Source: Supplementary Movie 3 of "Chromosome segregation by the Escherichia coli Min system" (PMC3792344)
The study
The authors combine computer simulations, biochemistry and live-cell microscopy to ask whether the Min proteins, known for selecting the cell division site, also act on chromosomes. MinD is an ATPase that associates with the membrane when bound to ATP; MinE stimulates its release. Several MinD point mutants are compared with the wild type.

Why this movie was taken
It follows the R219D mutant (arginine 219 changed to aspartate) in living cells. The cells are ΔminB, lacking their own MinC, MinD and MinE, and express MinD R219D together with MinE-EYFP from one bi-cistronic construct. The grey signal is MinE-EYFP; MinD itself is not labelled. Cells were grown at 34°C in LB with 30 μM IPTG for four hours, as for the matching wild-type movie (Supplementary Movie 1). Single panel, 8 frames, one image every 15 s, played at 3 frames per second; no clock is printed. Scale bar 5 µm.

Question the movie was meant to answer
Where is MinE-EYFP in cells carrying this MinD mutant, and does its distribution change over time?

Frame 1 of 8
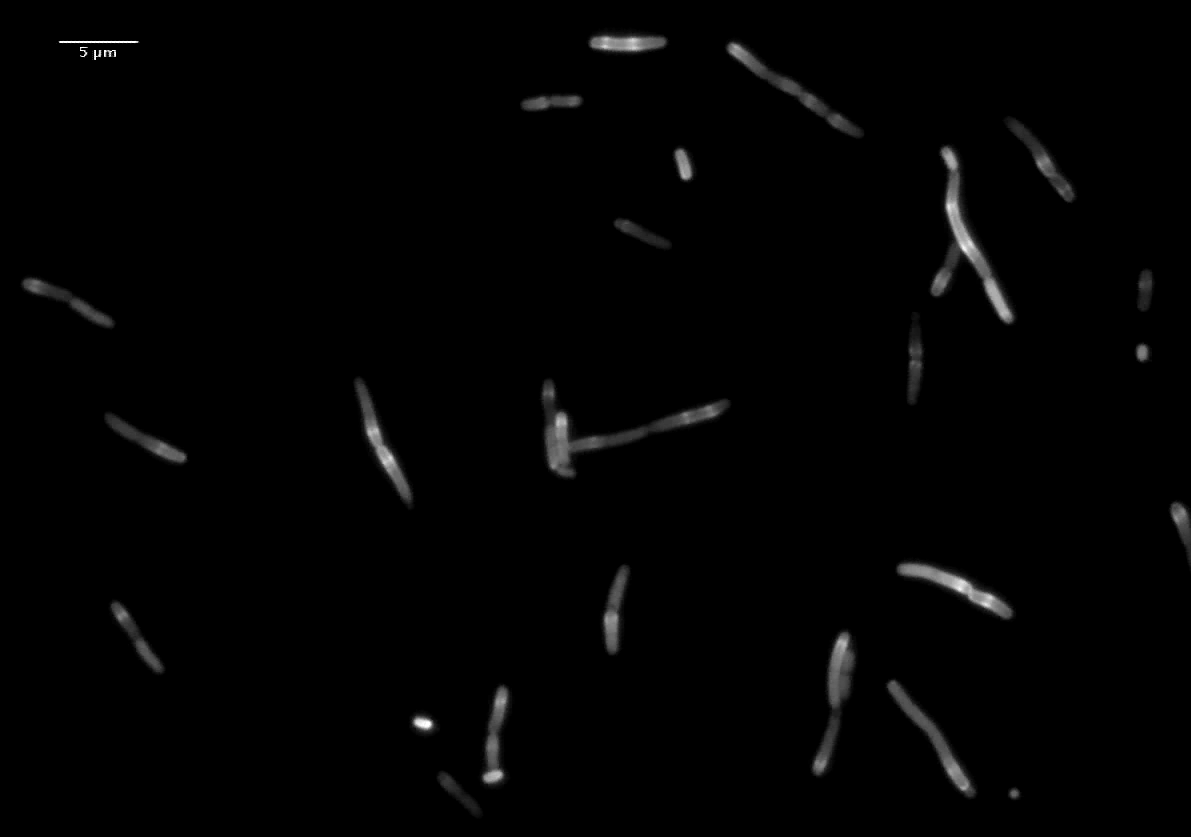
These E. coli cells carry a reduced Min system: MinD R219D and MinE-EYFP, with no MinC. In wild-type cells, MinD-ATP dimerises and binds the inner membrane, then recruits MinE. MinE triggers ATP hydrolysis and MinD leaves, exchanges ADP for ATP in the cytoplasm and rebinds elsewhere, usually toward the opposite pole. MinE often concentrates as a ring at the edge of the MinD zone, and the cycle typically takes tens of seconds to a couple of minutes. R219D swaps a positive charge for a negative one, probably to disturb a contact with DNA. The test here is whether the mutant can still organise MinE.

MinE-EYFP is already unevenly distributed in many cells: one half is brighter than the other, often with a band across the cell or bright edges that suggest membrane binding. Since MinE's membrane recruitment normally depends on MinD, the mutant probably still binds membrane and MinE. The longest cells hold several bright segments, while a few look nearly even. Small, bright cells resembling minicells lie beside long, constricted ones, as expected without MinC, which normally blocks division near poles. One frame cannot distinguish oscillation from fixed asymmetry, so the next intervals matter.

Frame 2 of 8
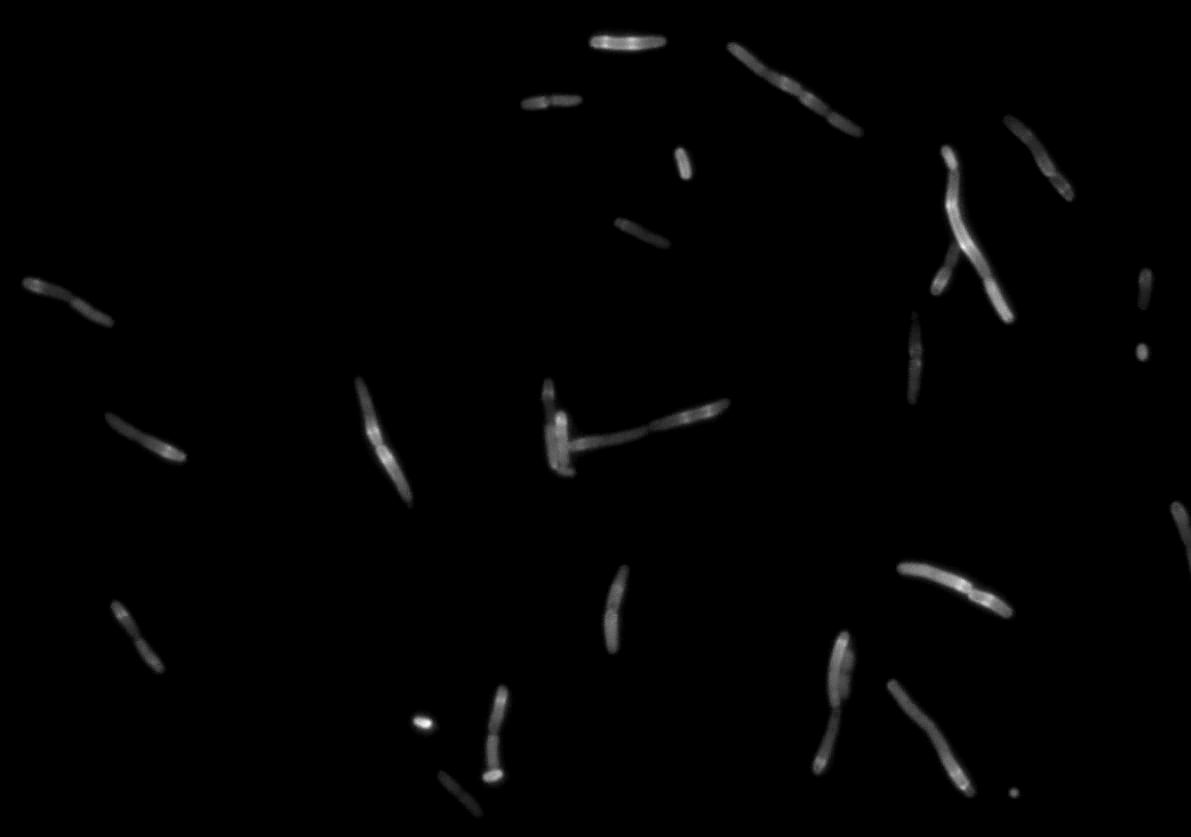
Over these 15 s, the brighter cells keep MinE-EYFP where it was, so MinD R219D is not driving a rapid, population-wide pole-to-pole exchange. Their mid-cell bands and bright edges stay in place. Membrane-bound MinE there is probably staying put or turning over locally, with released MinD rebinding close by.

Several dimmer cells already redistribute MinE. In the unconstricted far-left cell the band bounding the bright half moves about half a micrometre toward its pole, as a MinE ring would if it were stripping MinD from the edge of a polar zone. In the curved, constricted cell near the branched-looking group, the band beside the constriction weakens while the far end gains signal. The cell below the centre and the faintest cell, near the bright minicells, lose part of their bias and become more even. The cell cut off at the right edge dims by about a quarter, far more than its neighbours, so MinE is leaving its visible end. These could be parts of an oscillation, but no cell shows a clear reversal yet.

Most cells dim by less than a tenth, which may be bleaching, so shifts within a cell are more informative than total brightness.

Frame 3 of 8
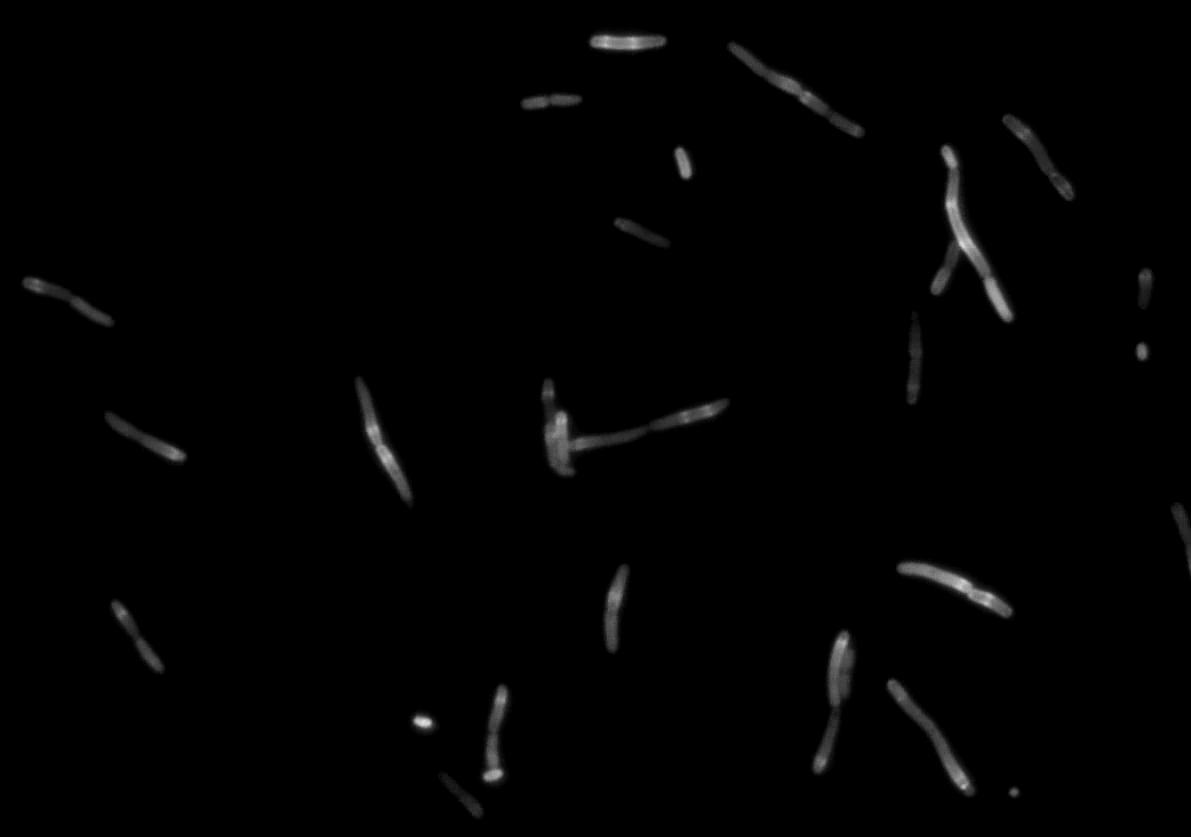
MinD R219D does move MinE in some of these cells, because bands now shift along the cell faster than bleaching could explain. In the faint constricted cell below the branched-looking group, the MinE-EYFP band on one side of the constriction fades while a new band appears near that half's pole. The curved cell above and to the right gains a band toward the end farther from its constriction. The cell below the centre continues the shift begun earlier and now favours its other half, a first reversal. The faintest cell reverses too: the half that held most of its MinE now holds only about a third.

The mutant probably still goes through the cycle of membrane binding, MinE-triggered release and rebinding at a new site. The far-left cell shows the release side of it, as its band comes still closer to the pole and the MinD zone beyond it presumably shrinks.

The long bright filament and several other bright cells barely change. Their cycles may be slower or stalled, probably because they make more protein: in other cells expressing MinE-EYFP with wild-type MinD, strong induction gave immobile clusters or irregular oscillations (PMC7276532). A return swing is still needed to show true oscillation.

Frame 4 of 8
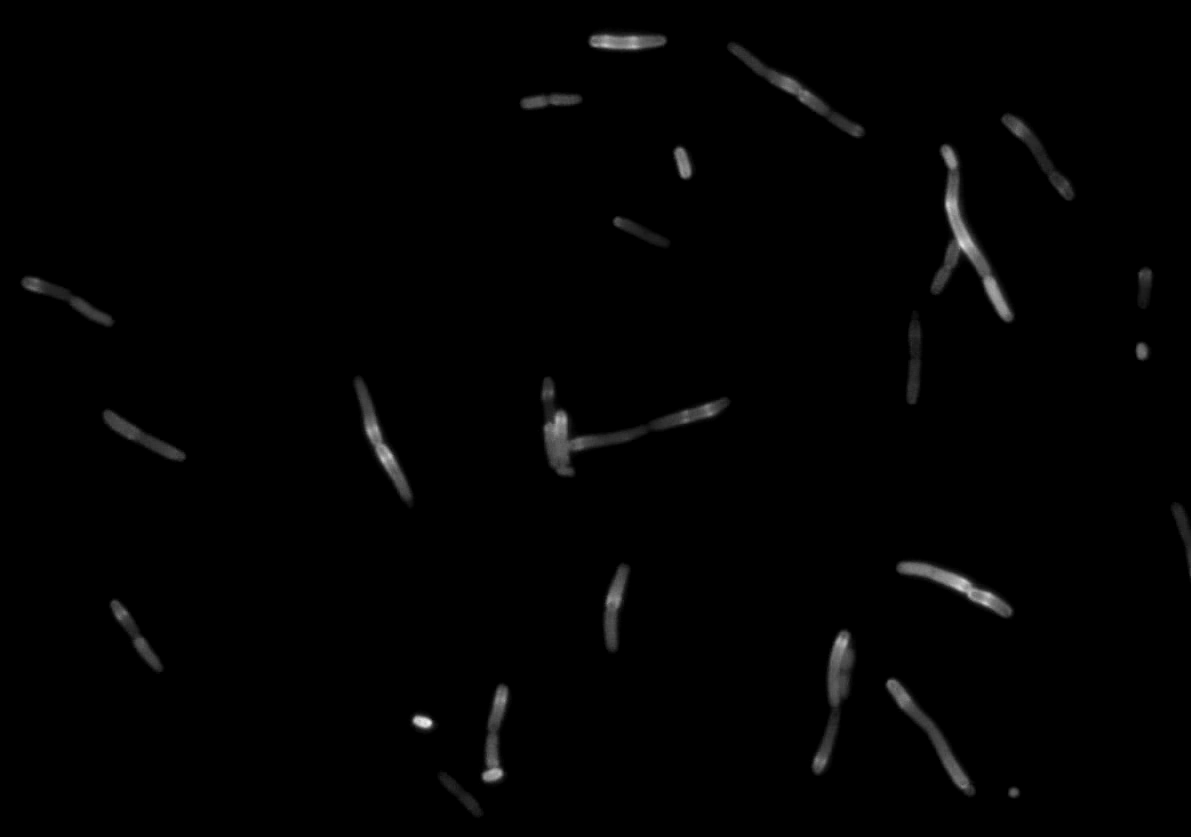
MinD R219D can carry a large part of a cell's MinE from one half to the other within 15 s. The clearest case is the unconstricted cell at the far left: the half that was brighter, with its pole-side accumulation, has dimmed, and the opposite half, which held about a third of the MinE-EYFP, now holds over half, up to a faint edge near mid-cell. Loss at one end with gain at the other argues against bleaching. MinE probably stripped MinD from the old zone, and the released MinD rebound at the opposite end and recruited MinE there. The edge could be a weak MinE ring bounding the new zone.

The long cell at lower right seems to shift its bias toward the other pole too, and is now about even between its halves. In the faint constricted cell, the half that had been quieter now moves: MinE leaves the constriction and shifts toward that half's pole, while the other half keeps its polar signal. The cells are out of step, as expected if each runs its own cycle.

The bright filament and the bright constricted cell at left of centre keep their patterns, so the difference between mobile and nearly static cells persists. A complete there-and-back cycle is still not clear.

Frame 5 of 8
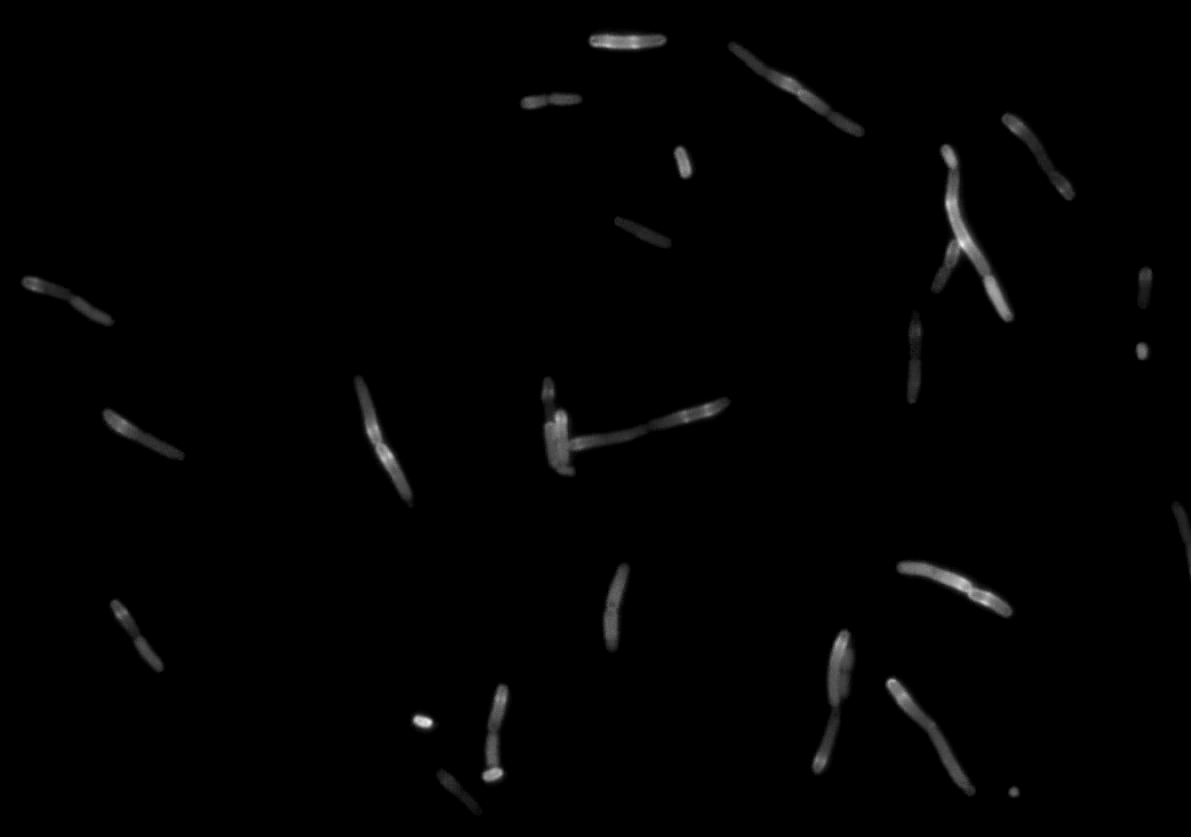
In the faintest cell, near the bright minicells, MinD R219D completes a there-and-back swing. The half that held most of its MinE-EYFP at the start lost it by 30 s and now holds about two thirds again, a cycle of about a minute. The cell below the centre is only part of the way back: the half that had gained MinE has lost its excess along with the band beside mid-cell, leaving the two halves nearly even. MinE has probably cleared the old MinD zone there, and MinD is starting to rebind at the opposite end. The small faint cell at upper centre, which had held its bias since the start, also loses its polar accumulation and becomes nearly even.

The unconstricted far-left cell shows a different phase: its newly occupied half brightens, the other half dims, and a clearer band forms nearer the occupied pole. In wild-type cells, a MinE ring at the zone edge moves poleward as MinD is released, so this band may be doing the same. The long lower-right cell also gathers more MinE at its favoured pole.

The bright filament and the linked cell with two bands barely change, so the mutant supports oscillation in some cells without a uniform population rhythm.

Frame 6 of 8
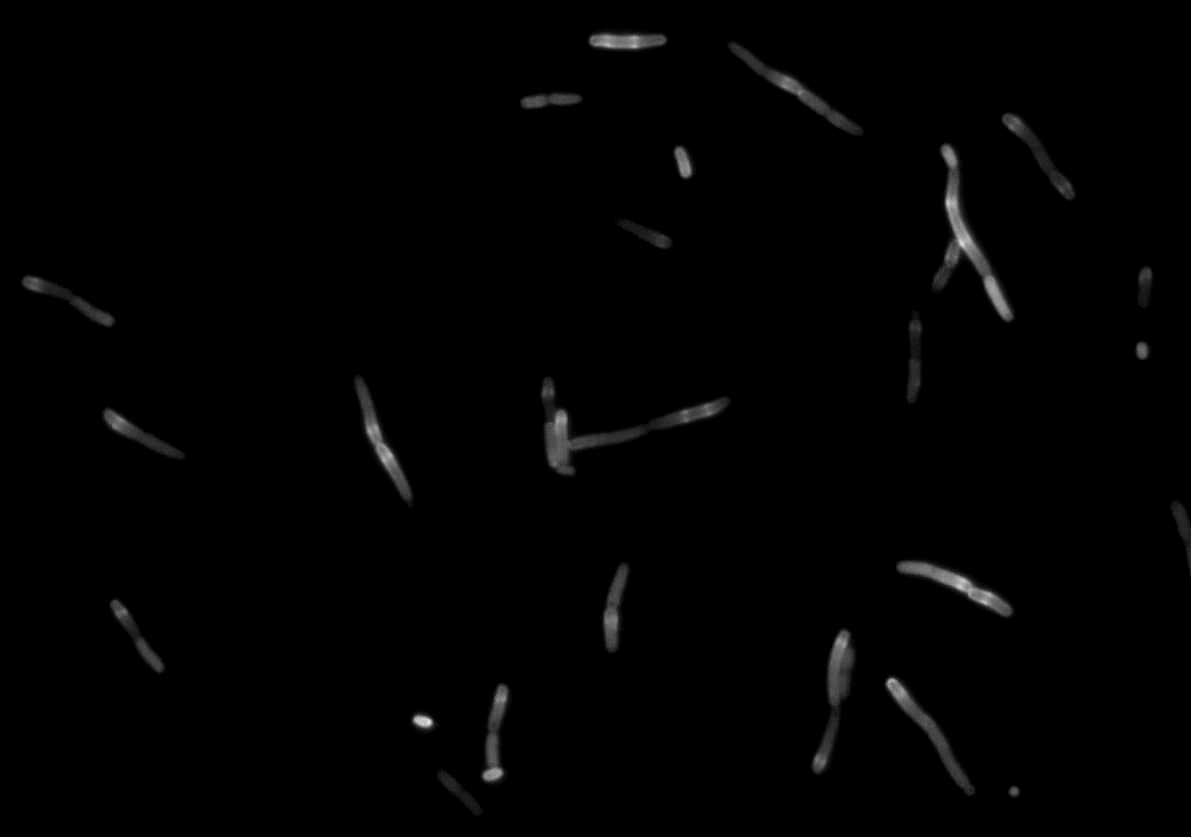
MinD R219D is building a new membrane zone in the cell below the centre, which completes the return swing that was under way. Last frame its MinE-EYFP was nearly even. Now one half is brighter, with its strongest signal in a band just beside mid-cell, while the other half has dimmed. MinD has probably rebound in that half and recruited MinE, which gathers at the zone's inner edge.

The long lower-right cell shows the opposite phase. Its band, which sat a short way in from the pole, now merges into a broad accumulation that reaches the pole itself. This fits MinE eroding a shrinking MinD zone toward the pole, as in wild-type cells, although 15 s sampling misses the movement between. The small faint cell at upper centre finishes its switch, from nearly even to a strong concentration at the opposite pole.

The bright filament and the two-band half of the linked cell still hold their patterns, so mobile and nearly static distributions continue to coexist. The dimmer half of the linked cell is not static: it loses the band at the end farthest from the constriction.

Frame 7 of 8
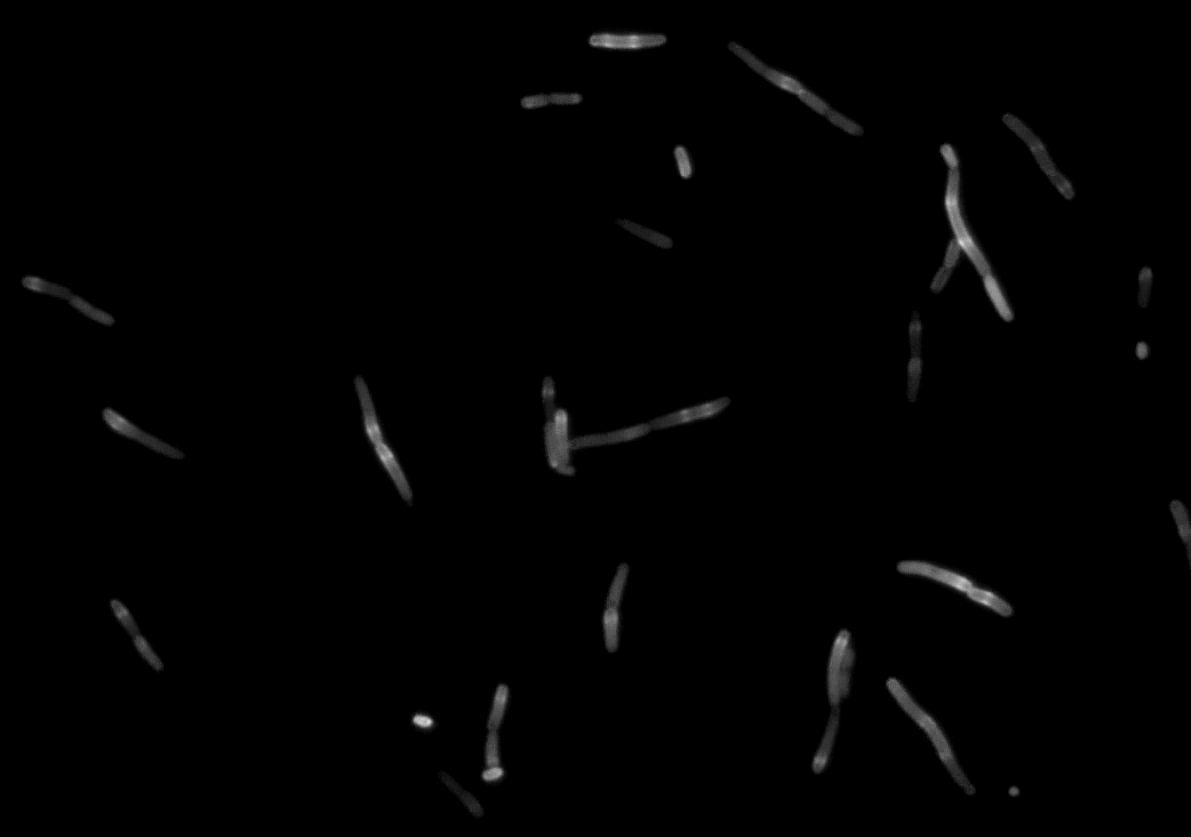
MinD R219D has finished clearing one pole of the long lower-right cell. The MinE-EYFP concentrated at that pole last frame has dispersed, and stronger signal now lies around mid-cell and in a band toward the opposite end. This supports the earlier reading of a shrinking polar zone: once MinE has stripped the last MinD from the pole, both are free to reassemble elsewhere, here probably as a new zone bounded by MinE bands. The curved cell at upper right does something similar, losing its polar accumulation on one side and gaining a band nearer the middle.

The cell below the centre is in an earlier phase. It keeps its new zone, now with a sharper step at mid-cell, as if MinD is still holding that half.

In the linked cell, the dimmer half gains MinE beside the constriction while its partner keeps both bands, so the two halves probably behave as separate compartments. The bright filament remains nearly static.

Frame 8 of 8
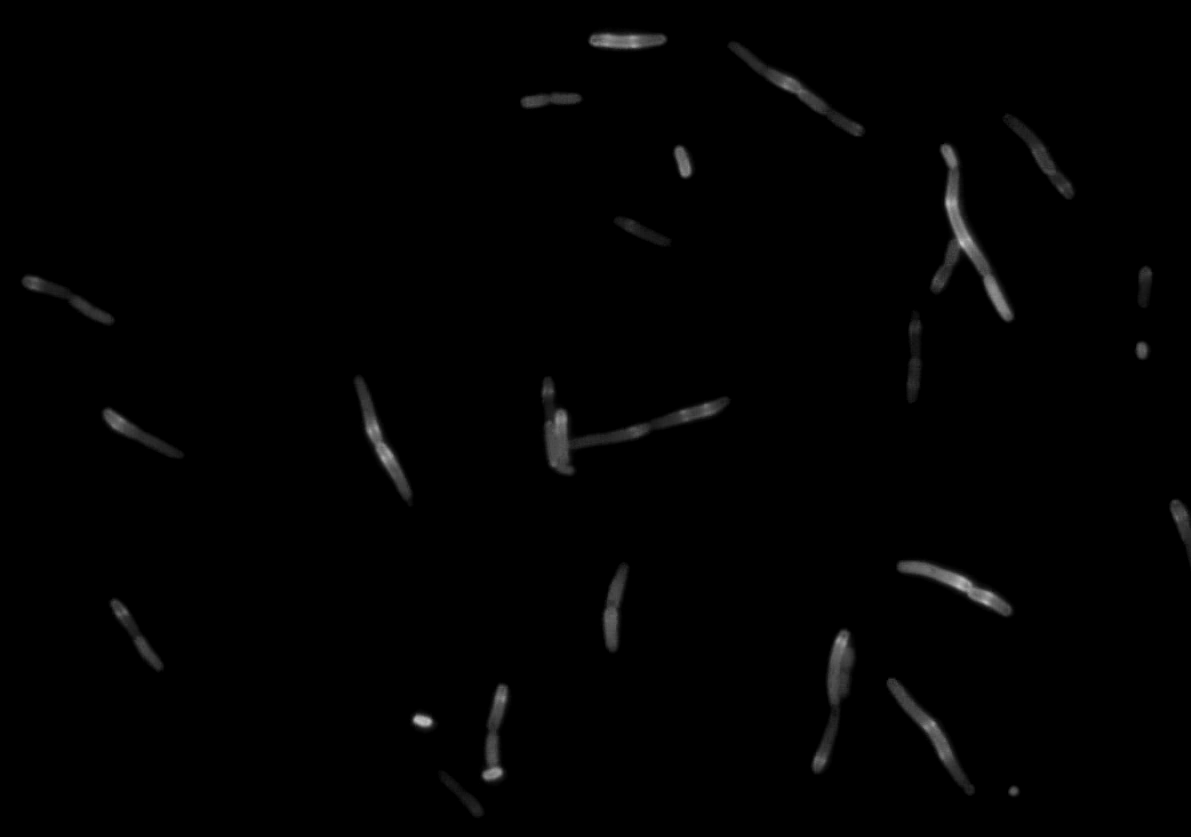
MinD R219D carries MinE through another reversal in the small faint cell at upper centre: the end favoured last frame has dimmed and the opposite end is now brighter. It was nearly even at 60 s and crosses back only now, so its half-cycle is about 45 s and a full cycle would take about 90 s, longer than the one-minute cycle of the faintest cell. The curved cell at upper right has nearly restored its starting pattern, with MinE back on the constriction side, so its cycle takes about as long as the whole movie.

The cell below the centre is starting to lose its zone. The MinE band beside mid-cell weakens and the other half gains a little, while the occupied pole hardly changes, so some released MinE is probably already crossing. In the long lower-right cell, MinE drains from the cleared end and sharpens into bands near mid-cell and farther along, as expected at the edges of a newly built MinD zone. The dimmer half of the linked cell likewise tightens its band beside the constriction.

The bright filament has stayed nearly static for all 105 s. The mutant can therefore still support MinE oscillation, though not visibly in every cell; this movie does not test its DNA binding.

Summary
In E. coli, membrane-bound MinD-ATP recruits MinE, which triggers MinD's release. Freed MinD exchanges nucleotide and rebinds elsewhere, so zones alternate between cell ends. Here only MinE-EYFP is seen, and MinD R219D's behaviour is inferred from it.

At 0 s many cells already held MinE in one half, in bands or along their edges. The faintest cell swung fastest, favouring one half at 0 and 60 s and the other at 30 and 90 s, a cycle of about 60 s. The cell below the centre had moved its bias to the other half by 30 s, was nearly even at 60 s and was back, with a band beside mid-cell, at 75 s, a cycle of roughly 75–90 s. The small faint cell at upper centre crossed over at about 55 and 100 s, giving about 90 s, and the curved cell at upper right needed about 105 s. The long lower-right cell favoured one end at 0–30 s and the other at 60–75 s; by 105 s bands stood at mid-cell and in the first half, but that pole had not refilled. The unconstricted far-left cell moved its band poleward at 0–30 s, reversed at 45 s and had not returned. The bright filament and several other cells kept nearly fixed patterns.

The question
MinE-EYFP lies in bands, at poles, along cell edges and diffusely through the cells. Its distribution does change: several cells redistribute it between ends, and some show a return (faintest cell, frames 1, 3, 5 and 7; cell below the centre, frames 1, 4 and 7; curved cell, frames 1, 5 and 8). Bleaching, about a quarter of the signal over the movie, cannot explain one end brightening as the other dims. Many cells stay nearly static, so oscillation is not visible everywhere.

The movie answers location and change clearly, but rhythm only partly, because 105 s covers one or two cycles. The matching wild-type movie also mixes a few swinging cells, with cycles near 75 s, with many static ones, so static patterns are not peculiar to R219D. Two small fields cannot show that the mutant equals wild type, and neither MinD nor DNA is seen.

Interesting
1. Dim cells swing and bright ones tend to stand still. Among 15 full-length cells, brightness and redistribution are strongly and inversely related (rank correlation −0.77), although two dim constricted cells are static. High expression is a likely cause: with wild-type MinD, MinE-EYFP oscillated in 95% of cells at low induction, but at high induction 90% had immobile clusters or irregular oscillations, and the tag weakens MinE's stimulation of MinD (PMC7276532). I am confident of the trend, less of the cause. Test: titrate inducer, label MinD, and use FRAP to see whether static bands turn over.

2. Some constrictions seem to divide the Min system. The two halves of the faint constricted cell keep about 41% and 59% of its MinE throughout, and the curved cell's main body keeps 73%, although bands swing inside them. The cell below the centre, with only a slight constriction, moves about a fifth of its MinE across. In the first two the septum has probably closed; equal exchange both ways is less likely but possible. Test: bleach one half continuously and watch the other, with a membrane dye.

3. Some minicell-like cells are much brighter than most full-length neighbours. Polar divisions may trap Min proteins, or short cells may simply retain more label. Brightness is clear, the cause speculative. Test: follow polar divisions and compare MinE-EYFP with a free fluorescent protein.

